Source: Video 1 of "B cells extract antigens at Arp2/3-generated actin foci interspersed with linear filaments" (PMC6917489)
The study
The authors image the actin cytoskeleton of primary mouse B cells and a human B cell line at the immune synapse, the contact a B cell makes with an antigen-bearing surface, while antigen is being taken up. The surface is usually a plasma membrane sheet loaded with an antibody that binds the B cell receptor and serves as surrogate antigen.

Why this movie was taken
It is part of the basic description of synaptic actin. One primary mouse B cell expressing Lifeact-GFP (labels F-actin) has spread on anti-Igκ F(ab')2; no inhibitor is mentioned. TIRF microscopy shows only the cell face next to the substrate. Left panel: raw Lifeact-GFP, grey. Right panel: the same cell overlaid with computer segmentation, foci (round filter) in magenta and fibers (line filter) in green; these colours are not separate stains. Stated time resolution 100 ms; printed clock 0.0 to 89.8 s. No scale bar; the exact time after contact is not stated.

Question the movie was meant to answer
How is F-actin arranged across the synapse, and how, if at all, do the segmented structures change over time?

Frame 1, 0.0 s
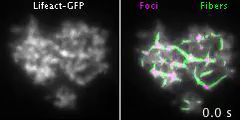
A primary mouse B cell has formed an immune synapse: its B cell receptors have bound anti-Igκ F(ab')2, the surrogate antigen, and the cell has spread over it. In B cells generally, receptor signalling remodels cortical actin, which first drives spreading and then helps the cell pull on antigen and internalise it. Branched filaments nucleated by Arp2/3 and linear filaments built by formins are the usual candidates for such networks, but Lifeact reports only where F-actin is, not how it was made. The movie asks how this actin is arranged and how long each structure lasts.

At this moment the cell already holds a broad, irregular contact of two joined lobes, plus a small, dimmer patch that is probably another part of the same cell touching down. F-actin runs through the interior of the contact as a lumpy meshwork rather than being confined to a rim. The segmentation picks out compact foci and elongated fibers, and many foci sit on fibers or where they meet, so the two probably belong to one connected network. The dark gaps may be actin-poor cortex or membrane lifted out of the TIRF field. A single frame cannot show turnover, force or antigen uptake.

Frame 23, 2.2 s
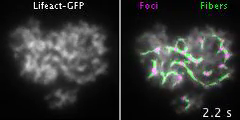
The B cell is rebuilding its synaptic actin within about two seconds while its contact barely changes outline, so this is mostly internal remodelling, not spreading. The fiber bridging the two lobes loses its far end and shortens into a hook. Below it, a fiber links the central junction to the arc along the lower edge by 1.2 s, and the connection between the upper and lower fibers then thins until they run as nearly separate strands. The dense actin clumps in one lobe disperse, leaving fewer foci, although a focus near that lobe's outer edge and much of the lower arc persist.

Lifetimes therefore differ: some structures last a second or less, others outlast this interval. Local polymerisation with severing or disassembly probably drives this, perhaps with sliding or myosin pulling; vertical membrane movement in the TIRF field could contribute. Some changes of class, such as a short fiber becoming a focus, may only reflect filter thresholds. The continuing links between foci and fibers support one connected, rapidly rewired network.

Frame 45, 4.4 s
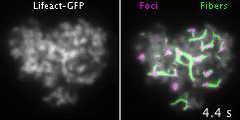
The B cell rewires its synaptic actin by swapping fiber connections while its contact outline holds. The long lower fiber separates from a short arched fiber beside it by 2.6 s, and by 3.2 s its upper end meets the thick central fiber in a Y. The arch then joins the same junction by about 4.0 s, and a small closed loop forms by 4.4 s. Raw Lifeact-GFP shows this junction too, so it is not just a filter artefact. The approach of existing fibers suggests sliding, zippering by crosslinkers or myosin pulling, though new polymerisation could also bridge the gaps.

The lower arc meanwhile breaks, leaving a short edge segment, so assembly and loss occur side by side. One focus inside the right lobe lasts throughout, while two new foci strengthen at the left lobe's margin away from any segmented fiber. Foci therefore need not arise on detectable fibers, which qualifies my earlier picture of one connected network; dimmer actin may still link them.

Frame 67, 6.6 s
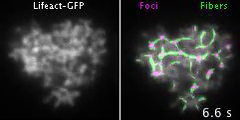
The B cell dismantles its central actin loop and assembles a longer cable across both lobes, again inside a nearly fixed contact. The loop's lower side frays from about 5.2 s and is lost by 6.0 s, while its upper side joins a fiber running into the left lobe. Raw Lifeact-GFP also shows this bridge brightening. Fragments and foci already lay along part of that path, so the cell probably linked and aligned existing actin as well as polymerising more; growth from one end alone would have to be very fast.

The descending branch separates from the cable and thins, and the lower edge segment fades. The left lobe's outer focus meets the cable's end at 5.6 s, then stops registering as a focus, whereas the lower isolated focus fades with no fiber attached. Foci therefore have at least two fates. The focus inside the right lobe still persists. The small patch below extends several short spikes, consistent with local protrusion.

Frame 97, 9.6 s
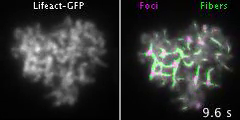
The B cell takes apart its cross-lobe cable and builds a ladder-like actin lattice in the left lobe. The cable's middle thins by 7.2 s and its right half is gone by 7.6 s, so this long structure lasted only a second or so. Meanwhile a focus condenses beside a short fiber inside the left lobe, links to the margin fiber by 8.0 s, and by 8.6 s is the node of a thick cross-fiber with a descending branch. A lower rung follows by 9.6 s, and raw Lifeact-GFP shows the same lattice. Foci can therefore precede fibers and become junctions, perhaps as nucleation or crosslinking sites that also capture existing filaments.

A focus above the small patch strengthens, connects to a neighbour and an ascending fiber, then weakens as the link breaks. The long-lived right-lobe focus becomes a fiber by 7.6 s. The patch loses most of its spikes as actin fills the gap to the main contact, strengthening the view that it belongs to the same cell.

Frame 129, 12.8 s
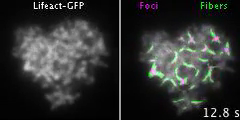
The B cell converts its left-lobe ladder into one curved cable, then breaks it up. The upper rung is lost by 10.0 s as the lower one thickens, and by 10.8 s the angular frame has smoothed into a U that survives to 11.6 s. Rounding of a connected structure suggests strands sliding or being pulled into alignment, perhaps by crosslinkers or myosin, though selective assembly and loss could give the same shape.

By 12.4 s the U's base has broken. The lobe's interior fills with diffuse Lifeact-GFP, so its actin has probably dispersed into finer mesh rather than vanished; membrane settling closer to the substrate could add to this. The corner focus outlasts the cable and brightens, behaving like a stable anchor. Toward the centre, fibers including the U's former side branch now partly encircle an actin-poor gap, with a new focus on the lower arc.

The descending fiber above the small patch fades and the actin bridge thins, leaving the patch nearly separate, so that link was transient.

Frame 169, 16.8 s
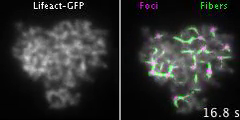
The B cell reinforces the actin along its left lobe's lower margin while the central fibers around the actin-poor gap come apart. The cable leaving the corner focus joins the neighbouring arched fiber by 14.8 s, making one straight margin cable. The corner focus then shrinks as a second focus appears along the cable and an upright fiber grows from the corner, reaching its longest near 16.0 s and fragmenting by 16.8 s. The anchor's actin has therefore probably been redistributed into fibers, by elongation or by bundling of nearby mesh, while the site itself persists.

In the centre, an X-shaped junction with a focus at its crossing forms by 13.6 s and is lost by 14.8 s; the lower arc's focus fades by 16.0 s. In the right lobe, a branched fiber straightens into a rod by 14.8 s, then shortens around a focus by 16.8 s. Raw Lifeact-GFP shows a compact bright spot there, favouring real condensation over a threshold switch.

The small patch's fiber curls into a hook around an actin-poor hole, so this region also remodels.

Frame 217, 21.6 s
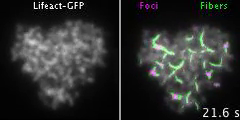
The B cell links its central actin into a branched T, then takes it apart, while its contact outline changes little. The upright fiber meets the crossbar by 17.6 s and joins the segment below it by 18.4 s. The trunk extends toward the small patch by 19.2 s, and raw Lifeact-GFP shows the same strand. Because separate pieces already lay along this path, end-joining or gap-filling polymerisation is likelier than growth from one tip. At 20.8 s the trunk's focus is diffuse and its middle is missing, consistent with severing or disassembly near the junction, though loss of tension or lifting out of the TIRF field is possible.

The left lobe's margin cable is mostly lost by 20.0 s, yet its corner focus persists, supporting a stable site with exchangeable fibers. Higher in that lobe, a clump at 20.8 s becomes part of a thick bent cable by 21.6 s. The right-lobe rod shrinks to its focus, extending the earlier condensation. In the patch, raw Lifeact-GFP closes the hook into a ring by about 17.6 s, and the actin-poor hole fills by 18.6 s. Actin may have closed around a membrane dent, or the mesh may simply have filled in; a focus and short branches remain.

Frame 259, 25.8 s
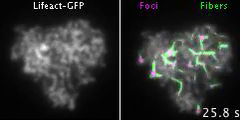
The B cell gathers actin in its left lobe into a dense, star-like cluster while the contact outline holds. The bent cable's inner end condenses into a focus by 23.0 s, which sprouts short arms by 23.6 s. By 24.4 s this focus belongs to a chain of foci and fibers, and the outer arm is then lost as the chain compacts. Raw Lifeact-GFP becomes exceptionally bright here by 25.8 s, so F-actin has probably accumulated, through a nucleation burst, inward pulling of fibers by myosin, or both; membrane moving closer to the substrate could contribute.

In the right lobe, the long-lived focus extends a fiber that joins the upright fiber above by 24.4 s. The focus is gone by 25.2 s while its fiber remains, and the joined strand then branches around a crossbar. The left lobe's corner focus instead persists and regrows an upright fiber, reinforcing its anchor-like behaviour.

The patch's cable disperses by 25.2 s as a hooked fiber forms toward the centre, renewing that connection.

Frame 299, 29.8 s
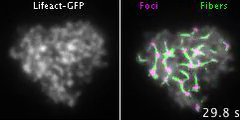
The B cell briefly encircles the lower half of its left lobe with actin, then spreads this into a network of foci and fibers linking the lobe to the small patch. The dense cluster dims by 26.4 s, but its focus persists and raw Lifeact-GFP there is nearly as bright again by 28.8 s. F-actin therefore accumulates repeatedly at one site rather than in a single burst. The corner fiber runs along the lower margin to the hooked fiber by 26.6 s. With the chain descending from the cluster it encloses a rounded area by 26.8 to 27.2 s, in raw signal too, before opening by 27.8 s. Bundling or contraction could round it, as could the shape of the overlying membrane.

The chain and hooked fiber stay joined, and by 29.2 s a nearly continuous cable reaches the patch. It breaks by 29.8 s, leaving foci along its path. Joining of existing pieces again seems likelier than growth from one tip.

In the centre, a focus forms where fibers meet by 27.8 s and becomes a Y-shaped junction; its upper right arm ends in a focus that brightens, then separates as a star by 29.8 s. Above the patch, a focus at 28.4 s precedes an upright fiber, consistent with foci seeding or capturing filaments.

The left corner focus disappears into a fiber at 26.4 s but returns by 27.2 s: the site recurs, rather than its focus persisting continuously.

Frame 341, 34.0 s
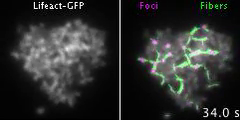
The B cell converts a compact central actin focus into a thick cable, then links it to neighbouring fibers. The star seen at 29.8 s peaks in raw Lifeact-GFP at 32.0 s, joined to a fiber above by 32.4 s. By 32.6 s its signal stretches sideways, and by 34.0 s it is a bar across the right lobe meeting the descending central fiber. Because the focus dims as the bar lengthens, its filaments were probably drawn out or bundled, perhaps with outward polymerisation too. The left-lobe star instead links to the margin fiber by 31.2 s, stays bright to about 31.4 s, then shrinks to scattered foci. Similar clusters thus have different fates.

A straight central fiber loses its upper end between 30.4 and 30.8 s, but the rest stays bright in raw Lifeact-GFP. It comes to lie against the star from about 31.4 s and shortens, remaining recognisable until about 33 s, when it is absorbed into the branched structure beneath the bar. The curved cable bordering an actin-poor gap above the small patch also lasts more than 3 s. Both outlive the sub-second segments around them, perhaps because crosslinking protects thicker bundles.

At the periphery, F-actin strands appear beside the right lobe's lower edge, and a separate spot appears below the patch from about 31.4 s. These are probably new membrane contacts, though the spot's connection to this cell is unseen.

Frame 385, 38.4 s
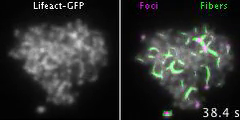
The B cell disperses its central actin focus as a curved cable forms beside it, and builds a new cluster in the right lobe. A focus condenses at the central junction beside the bar from 34.8 s and brightens modestly in raw Lifeact-GFP, to a maximum at 35.6 to 36.0 s. The bar's inner half is lost between 35.4 and 35.6 s, just as this focus is brightest, so actin may have shifted from bar to junction, though local loss and gain would look the same. The focus fades by 36.2 s. An adjacent short fiber meanwhile closes into a small ring at about 36.2 s, which opens into a thick C by 36.8 s and lasts to 38.4 s; raw signal also shows the curve. It may gather filaments released from the focus, but their transfer is not visible.

The bar's outer half survives and bends. A focus appears at its inner end by 36.8 s, then connects to the long-lived Y-shaped junction above by 38.4 s, as raw signal rises there. Joining plus local polymerisation or contraction probably builds this cluster.

A fiber beside the lower actin-poor area fades, regrows, detaches from the centre and reaches a pre-existing focus by 38.4 s, supporting capture. The separate spot below brightens without moving, consistent with a stable local contact.

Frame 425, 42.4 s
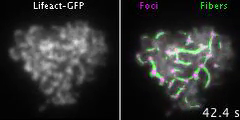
The B cell breaks up its right-lobe cluster and assembles two larger actin structures: a cable across the lobes and a beaded arc below it. The cluster splits by 39.6 s and its core is diffuse mesh by 40.4 s. Short fragments and a focus already lie along the cable's path at 39.6 s. They become a long fiber by 40.4 s, which joins a left-lobe focus by 41.6 s and thickens, with raw Lifeact-GFP bright at both ends. Joining of pieces plus local polymerisation or bundling again fits best, though the cluster may have supplied filaments.

The C-shaped cable collapses into a focus by 39.6 s, so fibers can also condense. That focus briefly links the left margin chain to the lower arc at 41.6 s, but the link is lost by 42.4 s. Two foci joined by a thick fiber anchor the arch beside the actin-poor area, and the arch outlasts the focus at its lower end.

The separate spot is brightest near 39.0 s and has lost more than half its signal by 41.2 s. As it fades, a small knob appears between it and the patch, and by about 42.2 s the two lie in one faint streak. The spot is therefore probably the end of a thin protrusion from this cell, whose actin disassembled or lifted from the surface.

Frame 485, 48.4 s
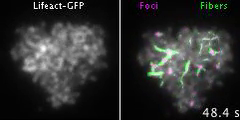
The B cell dismantles its cross-lobe cable and concentrates actin again at the cable's left-lobe end. The cable thins from 44.4 s and is gone by 46.4 s, having lasted about 5 s, longer than the earlier one. The left-lobe focus first dims, then gains a fiber from the upper margin by 45.4 s and a descending arm by 46.4 s. By 48.4 s it is a star with the brightest Lifeact-GFP in the contact, at essentially the place that flared at 25.8 s. Accumulation follows these connections, which suggests inward pulling or bundling, though renewed nucleation at a recurrent site fits equally well.

Toward the centre, a focus with a tail at 45.4 s becomes a thick fiber by 46.4 s that lengthens downward by 48.4 s, while the neighbouring forked strand is lost by 47.4 s. In the right lobe, a focus present from 43.4 s outlasts the fiber it carried to the edge. The arch beside the actin-poor area fragments by 44.4 s, and the patch loses most of its fibers while remaining in the TIRF field as diffuse actin, so close contact there does not require detectable fibers.

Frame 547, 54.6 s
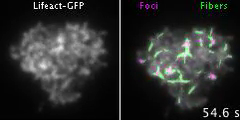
The B cell disperses its left-lobe star, builds up the focus beneath it, bends the remaining actin into an arch and assembles a new dense cluster centrally. The star dims by 49.4 s and its focus is lost by about 51 s, while its fiber survives. The focus beneath it brightens sharply as the star begins to fade, has arms by 48.8 s and matches the star's signal by 49.4 s; nearby actin may have been redistributed, though separate nucleation fits too. By 52.4 s a continuous arch runs from the surviving fiber's region to the corner focus and, with the lower margin fiber, borders a rounded area of diffuse actin around the lower focus. It lasts beyond 53.6 s before fragmenting. Linking of existing filaments plus bundling probably made it; tension or membrane shape could curve it.

The lower focus grows a tail that meets a lower margin fiber by 53.6 s, dims enough to drop out of the segmentation near 54.0 s, then is bright again by 54.6 s, so it is a recurrent hub. Centrally, a focus at 51.6 s gains arms, then becomes a two-focus cluster by 53.6 s, and raw Lifeact-GFP brightens there, consistent with local nucleation or contraction.

The right lobe's branched chain breaks into short pieces, yet a focus at its lower edge lasts from 50.4 s. The patch loses its ascending fiber and its actin forms an edge crescent, probably a remodelled local margin.

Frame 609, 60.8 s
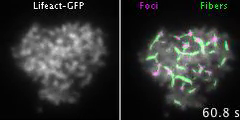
The B cell joins its two dense actin sites into a shared network, then breaks it into shorter pieces. The left-lobe hub's tail first loops into the lower margin fiber at 55.6 s, as the central cluster reaches a focus at the upper edge. By 56.8 s a thick fiber links the hub to a new central junction, and by 57.6 s several fibers converge there. Raw Lifeact-GFP dims at both original sites as strands extend, suggesting that filaments were drawn out or bundled, although local loss plus separate polymerisation could look the same.

By 59.8 s the links have fragmented and the hub has weakened. A piece separated from the network's lower end instead straightens into a thick cable, present from 58.8 to 60.8 s; crosslinking may stabilise it. The corner focus gives way to a fiber, then returns by 59.8 s, supporting a recurrent site.

In the right lobe, the lower-edge focus is lost by 55.6 s, and a margin fiber assembles by 57.6 s, then fragments. By 60.8 s foci and fibers form a new curved frame above the centre.

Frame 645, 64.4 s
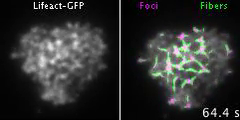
The B cell opens its curved actin frame and rebuilds the pieces into a denser foci-and-fiber lattice across the centre and left lobe. The frame's lower bar breaks at 62.0 s as a focus appears just beneath it. By 62.6 s a fiber joins this focus to another at the centre, and by 63.2 s a thin strand links them to two foci condensing at the frame's former left side. An arched strand then meets a horizontal fiber, present since 61.4 s, enclosing an actin-poor gap by 64.4 s. Foci here precede their links, supporting seeding or capture of filaments.

Raw Lifeact-GFP brightens at the paired foci and, by 64.4 s, at a left-lobe focus that gains upright fibers, so local nucleation or contraction probably concentrates F-actin there. The thick lower cable is lost by 62.6 s, so any crosslinking stabilised it only briefly. The corner focus again gives way to a fiber. A fine spike extends from the left margin, probably a local protrusion, while foci form at the patch's edge.

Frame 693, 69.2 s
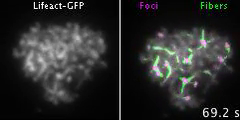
The B cell turns its dense lattice into a central actin ring, then disperses much of it into separate foci and short fibers. The left-lobe focus first becomes a many-armed star, brightest in raw Lifeact-GFP at 65.2 to 66.0 s. It loses its arms by 66.8 s and becomes a curved fiber, another brief burst whose filaments were probably partly bundled or drawn out.

As the star fades, central strands reorganise into a rounded basket around a focus. A fiber from a margin focus reaches it by 67.6 s, but by 68.4 s only part of the ring is still segmented. Raw signal also shows the ring, and a fainter curve remains at 69.2 s, so segmentation exaggerates its loss. Contractile bundling could round it, as could actin around a membrane dent; neither is resolved.

The focus above the patch lasts throughout while exchanging arms, including one that descends along an actin-poor gap by 67.6 s. This supports lasting hubs with replaceable fibers.

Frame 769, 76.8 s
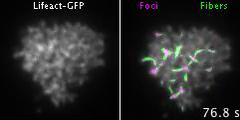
The B cell loses much of its sparse, bright actin and shifts toward a dimmer, more even mesh, especially in the right lobe. Right-lobe foci and fibers become scarce by 75.6 s. The brightest structures there dim while the faint background holds, and average Lifeact-GFP falls by roughly a tenth. Some filaments therefore probably disassembled, dispersed or lifted from the surface; bleaching may add to the dimming, but membrane settling closer would have raised the signal. Above the small patch, actin spots and fine strands break up the dark gap by about 73.0 s, yet total signal there does not rise, so local redistribution fits better than new accumulation. Lower contrast may also hide fibers from the filter.

Larger structures still form and dissolve. Left-lobe foci link to a central focus by 71.6 s, then strands curve into an open ring by 74.4 s. The ring opens into a T by 75.6 s, and its trunk separates below a junction focus by 76.8 s. This again suggests reconnection or bundling plus disassembly.

The hub above the patch gives way to a fiber and is lost by 74.4 s, so hubs are not permanent; the left corner focus instead persists from 71.6 s onward.

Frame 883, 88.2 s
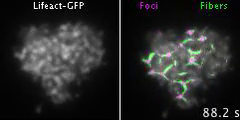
The B cell returns from an even mesh to thick cables, then breaks these into a foci-and-fiber lattice, so the mesh was a passing state. By 78.8 s a central focus carries a thick fiber into the right lobe, although average Lifeact-GFP there has recovered only slightly; actin has been concentrated again rather than simply moved closer. This cable persists through 82.4 s with foci at both ends, and raw Lifeact-GFP peaks at its outer end at 80.6 s. It then shortens toward the inner focus by 84.4 s, consistent with disassembly, severing or contraction.

Below it, a second cable shrinks around its focus by 82.4 s, then is a focus-free bar by 84.4 s. Nearby, a focus with a fiber becomes a two-focus bar that lasts to 86.4 s and is a T reaching toward the patch by 88.2 s. From about 84.8 s raw signal shows these strands curving around an actin-poor hole between the main contact and the patch. The hole may be a membrane dent or merely a gap in the mesh.

The left corner focus is lost by 82.4 s, reappearing only weakly by 88.2 s. The left lobe's upper margin dims from about 84.4 s, suggesting local retraction, lifting or actin loss. The separate spot brightens again and from 85.6 s carries a faint strand pointing to the patch, supporting the view that it ends a thin protrusion of this cell.

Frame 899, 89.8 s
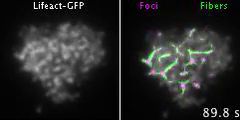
The B cell joins a long cable into its right lobe while nearby actin structures come and go, so remodelling continues to the end of the movie. The central fiber is linked to the focus beneath it by 88.4 s. A separate fragment lies ahead of its outer end at 89.6 s, and the two form one cable by 89.8 s. Gap-filling or end-joining again fits better than growth from one tip, although the join is less distinct in raw Lifeact-GFP.

In the left lobe, a diagonal fiber persists throughout and gains a junction focus, and the corner focus is clear again from 89.0 s, supporting a recurrent site. The T loses its focus at the patch and its trunk shortens, while a new focus strengthens beside it without a detectable fiber.

Over 90 s, this synapse therefore shows a persistent interior network of short-lived foci and fibers that repeatedly link, split and sometimes interconvert. Whether they pull on antigen cannot be judged here.

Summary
This B cell maintains a broad synapse on surrogate antigen while continually rebuilding the actin inside it. Its contact area stays within about 5% for the first 66 s, then is roughly a tenth smaller by the end, as average Lifeact-GFP also dims, partly perhaps by bleaching. Actin between the small lower patch and the main contact becomes much denser during the first 30 s. Within the synapse, F-actin forms a mesh containing dense foci and fibers that link, split and sometimes interconvert. A loop appears at 4.4 s and is lost by 6.0 s; a left-lobe ladder becomes a U-shaped cable by 10.8 s and breaks by 12.4 s. Dense clusters flare, for example at 25.8, 32.0, 48.4 and 65.2–66.0 s; the 25.8 s cluster dims, rebrightens and finally disperses after 31.4 s, and the 48.4 s star forms at essentially the same place. A cross-lobe cable lasts about 5 s before disappearing by 46.4 s. The actin becomes dimmer and more even by 76.8 s, then regains thick cables by 78.8 s. Polymerisation, severing and bundling probably drive this turnover, but none is directly visible. Myosin pulling seems unlikely to be essential: in a related movie from the same study, cells given a myosin II inhibitor still remodel within seconds, though only one field was compared. On similar surfaces, foci have been attributed to Arp2/3 and fibers to a formin, with foci promoting antigen extraction (work discussed in PMC9142150).

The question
F-actin is distributed through the interior of the synapse as foci and fibers within a diffuse mesh, not confined to a rim (0.0, 12.8, 34.0, 60.8 and 89.8 s); signal is lowest at the edge and rises inward. The structures are highly dynamic. The raw fine actin pattern is about half changed in 2.5 to 3 s and essentially replaced within 10 s. Segmented foci seen in more than one sample typically last about a second, a few lasting over 5 s. Foci can precede fibers (7.6–8.6 s), become junctions (27.8 s), or form as a fiber collapses (39.6 s), while others lack detectable fibers (89.8 s). Foci lie beside fibers only somewhat more often than chance (77% against 66%), so a single connected network is not established. The movie answers arrangement and change clearly for this one cell, but lifetimes and conversions only partly, because filter thresholds and TIRF depth affect what is segmented. It does not show molecular mechanism, force or antigen uptake.

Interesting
1. A left-lobe corner focus recurs at one place from the first seconds to the end (for example 2.2, 12.8, 27.2, 59.8, 71.6, 89.0 s). A focus is segmented there in about two thirds of frames, against about 14% at a typical position, though it is scarce at 55–60 and 80–85 s. A persistent receptor cluster or adhesion may renew actin there. In other B cells, protrusive actin patches live longer when receptor-specific antigen is present (PMC6599028). I am confident of the recurrence, not the cause. Test by imaging labelled antigen and adhesion proteins together with Lifeact.

2. Dense clusters flare, and fibers sometimes extend or appear nearby as they fade (32.0–34.0, 65.2–66.8 s). Averaged over all foci tracked for about a second or more, nearby fiber rises slightly when a focus appears and changes little when it disappears, so these examples are not a general rule. Foci may capture or organise fibers, but filament transfer is unproven. Test with sparse actin speckles or photoactivation, plus acute Arp2/3 or formin inhibition while following single foci.

3. Fibers sometimes enclose actin-poor or diffuse areas as rings or arches (17.6, 26.8–27.2, 64.4, 67.6, 74.4, 84.8–88.2 s), and the patch's ring fills within about a second. These could be actin around membrane invaginations, perhaps at antigen uptake sites, or chance gaps in a mesh. Low confidence. Test with a membrane dye, labelled antigen and axial-resolution imaging, comparing gap positions with randomised positions.

